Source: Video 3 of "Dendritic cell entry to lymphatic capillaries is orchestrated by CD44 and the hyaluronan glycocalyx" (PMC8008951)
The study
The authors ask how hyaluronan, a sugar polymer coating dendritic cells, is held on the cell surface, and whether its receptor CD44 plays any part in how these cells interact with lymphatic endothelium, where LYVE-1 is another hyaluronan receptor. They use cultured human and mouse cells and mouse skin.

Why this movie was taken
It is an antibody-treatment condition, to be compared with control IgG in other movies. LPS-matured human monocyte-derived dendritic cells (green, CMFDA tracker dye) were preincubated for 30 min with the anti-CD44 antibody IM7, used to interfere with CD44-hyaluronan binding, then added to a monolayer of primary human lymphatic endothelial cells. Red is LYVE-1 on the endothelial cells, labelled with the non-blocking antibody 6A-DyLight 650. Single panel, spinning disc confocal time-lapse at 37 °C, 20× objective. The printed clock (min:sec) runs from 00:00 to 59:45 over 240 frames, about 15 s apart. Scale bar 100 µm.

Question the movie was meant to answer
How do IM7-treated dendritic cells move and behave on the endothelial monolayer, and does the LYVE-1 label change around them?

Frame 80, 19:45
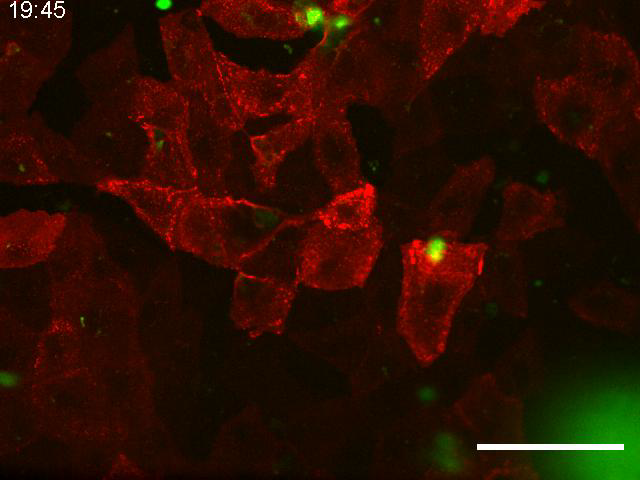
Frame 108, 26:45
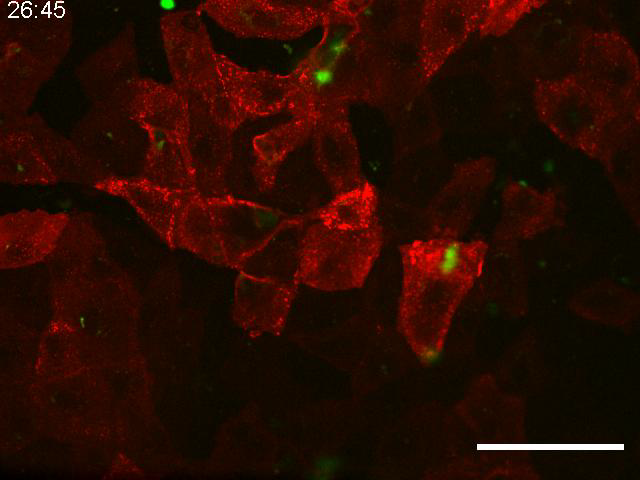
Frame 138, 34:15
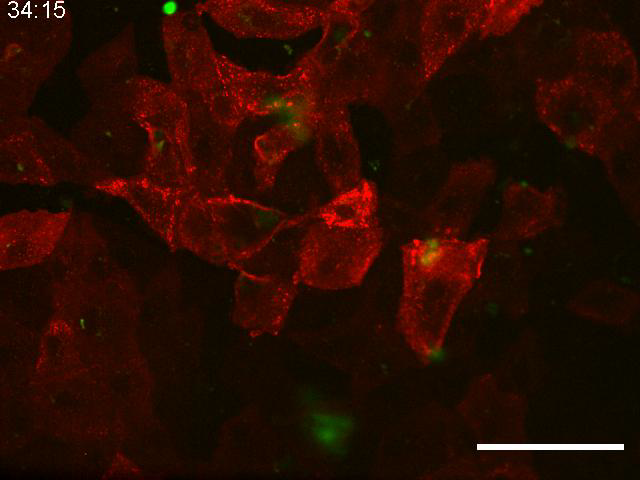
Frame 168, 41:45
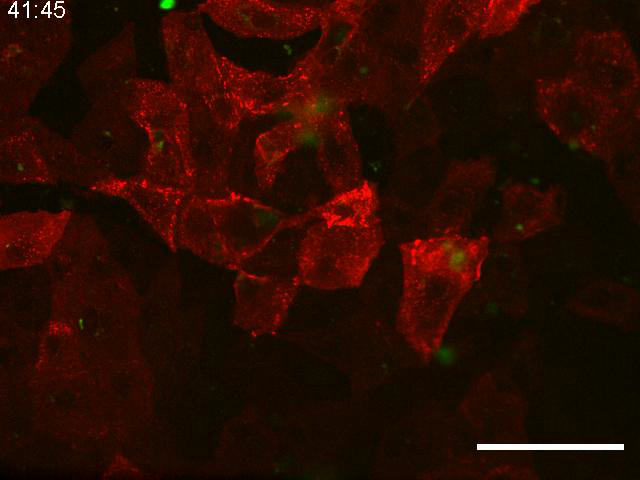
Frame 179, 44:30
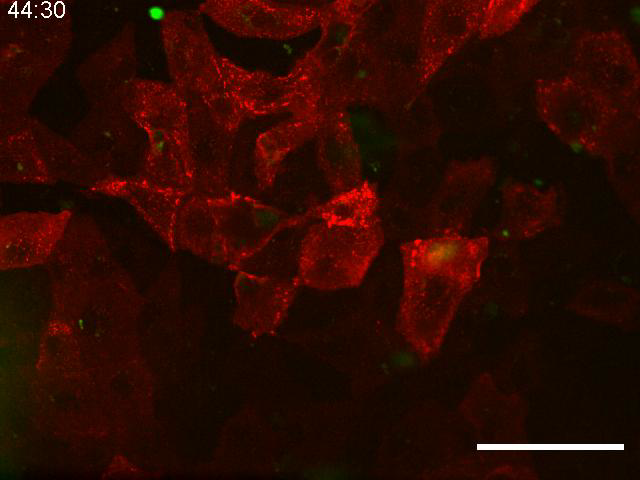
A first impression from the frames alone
A tiny CMFDA-positive particle travels steadily to an endothelial edge and stays. Seen: a spot of only a few micrometres, much smaller than a dendritic cell, is clear by 19:45. It travels in a fairly consistent direction for some tens of micrometres, reaches the lower edge of the right-hand neighbour at about 37:30-39:15, moves along it and remains near its lower corner until 59:45. The notes do not describe it. Its slow, persistent path differs from the rapid movement of the floating clump and from stationary debris. Inference: it could be a motile dendritic-cell cytoplast, a migration-shed fragment or apoptotic body carried on endothelial membrane, or material taken up and transported by an endothelial cell. Anucleate motile fragments are known from other leukocytes; nothing here identifies this one.

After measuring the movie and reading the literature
Tiny green particle only jiggles like passive debris
A tiny dye-labelled particle that seemed to travel purposefully to the edge of a lymphatic endothelial cell actually wanders at random, as a loose speck jostled by heat would, although what it is made of was not tested.

The tests that would identify this particle (membrane, nuclear or annexin V labels, z-stacks) cannot be run on this movie, so its composition and origin stay unknown. What can be tested is how it moves, and it is one particle.

It is real. A compact green spot, about 3.6 µm wide as imaged, is absent until frame 77, appears blurred at frame 78 and sharpens by frame 81. It evidently settled from the medium. It was followed in 160 of 160 frames and ended 47 µm away, over the left side of the right-hand neighbour.

The described motion does not hold. Sparse stills suggest a slow journey; at 15 s sampling the particle steps about 2 µm per frame in unrelated directions, over a 357 µm path. Mean squared displacement grows in proportion to time (exponent 0.99), successive steps are uncorrelated (0.02), steps are Gaussian, and random walks go at least as far in 12% of runs. Random-walk statistics were the first reader's own refutation test. Self-propulsion with even 5 s of directional memory would give a correlation of about 0.22; none of 200 simulations matched the data.

It also does not dock. Steps are as large at the margin as before it (6.2, 6.6, 6.5 µm² per frame) and over LYVE-1-rich as over LYVE-1-poor surface. Specks attached nearby move less than 0.3 µm² per frame.

Three measurements lean the other way: a weak upward bias (t = -1.9), a slightly tight late range (p = 0.07), and comparison particles. Across six tracks in three movies, 6 of 6 lack step correlation and 5 of 6 have a random-walk exponent, but 3 of 6 travel further than pure diffusion allows (p = 0.003, 0.015 and about 1e-8), and 5 of 6 trend left. Weak flow could explain this, though two particles in the main movie drift in opposite vertical directions. The cause is untested. Two of these particles are in control IgG, so IM7 is not required.

The diffusion coefficient, 0.108 µm²/s, is compatible with a roughly 2 µm sphere near a surface, given assumed viscosity and wall slowing (inference). Slower diffusion near walls is established, and single Brownian tracks can look deceptively ordered.

The source paper's passages read, and Figures 3, 4 and S5, do not report the particle or its motion. I conclude that it is probably ordinary loose debris or dye in Brownian motion, about 87% likely. Propulsion of 0.02 µm/s would have been missed more than half the time, so a very slow bias remains possible.

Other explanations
1. Motile cytoplast or fragment, about 4%. For: size, net approach to the edge. Against: no directional memory. Constant propulsion added to jitter would be detected in 97% of simulations at 0.04 µm/s, 82% at 0.03, only 46% at 0.02, so slower propulsion is not excluded.
2. Carried by endothelial membrane or inside an endothelial cell, about 4%. Against: 2 µm random steps each 15 s, unchanged across cells, while attached specks move under 0.3 µm² per frame. No z-stack to settle it.
3. Weak fluid flow in addition to diffusion, about 40% as a minor component, compatible with the leading account. For: 3 of 6 particles have net drift and 5 of 6 have leftward mean motion. Against: in the main movie the target and particle B drift in opposite y directions with uncorrelated steps. The cause of the drift was not established.
4. Capture by LYVE-1 at the margin, about 5%. For: late range p = 0.07. Against: undiminished steps there.
5. Stage or compression artefact, under 1%.

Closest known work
Nearest: PMC4600737 (opened passages): diffusion of a Brownian particle near a no-slip wall is slower than in bulk; same physics, simulated nanoparticles. PMC6325064 (opened passages): linear MSD marks simple diffusion and single Brownian tracks can look non-Brownian; same pitfall, different objects. PMC13419584 (opened passages): neutrophil cytoplasts in lung capillaries, 0.12 µm/s, persistence 0.34; differs in cell type, size and directional memory (straightness ratios depend on track length, so 0.13 here is not directly comparable). PMC8008951 (source, opened): not mentioned. PMC5987709 (abstract only): lymphatic endothelial vesicles acting on dendritic cells; different source. What is left as new: nothing beyond one more diffusing speck.

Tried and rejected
Directed stretch by phase: best is frames 105-150, alpha 1.06, straightness 0.25, no persistence. Slower steps over LYVE-1: none. Confinement at edge: p = 0.07. Shared drift with particle B: none. Dendritic-cell controls were mixed: one gave alpha 1.35 and step correlation 0.29, but that tracking had gaps and probably switched objects; others gave alpha 0.95, 1.21 and 0.82, so alpha alone does not separate cells from specks here. The persistence simulation replaces this control. Automatic tracks with alpha below 0.6 were not individually checked, probably intermittent detections, and were not used. One V4 track failed to fit. V2 is a zoom of V1; V5-V7 use other labels or mouse cells; not opened.

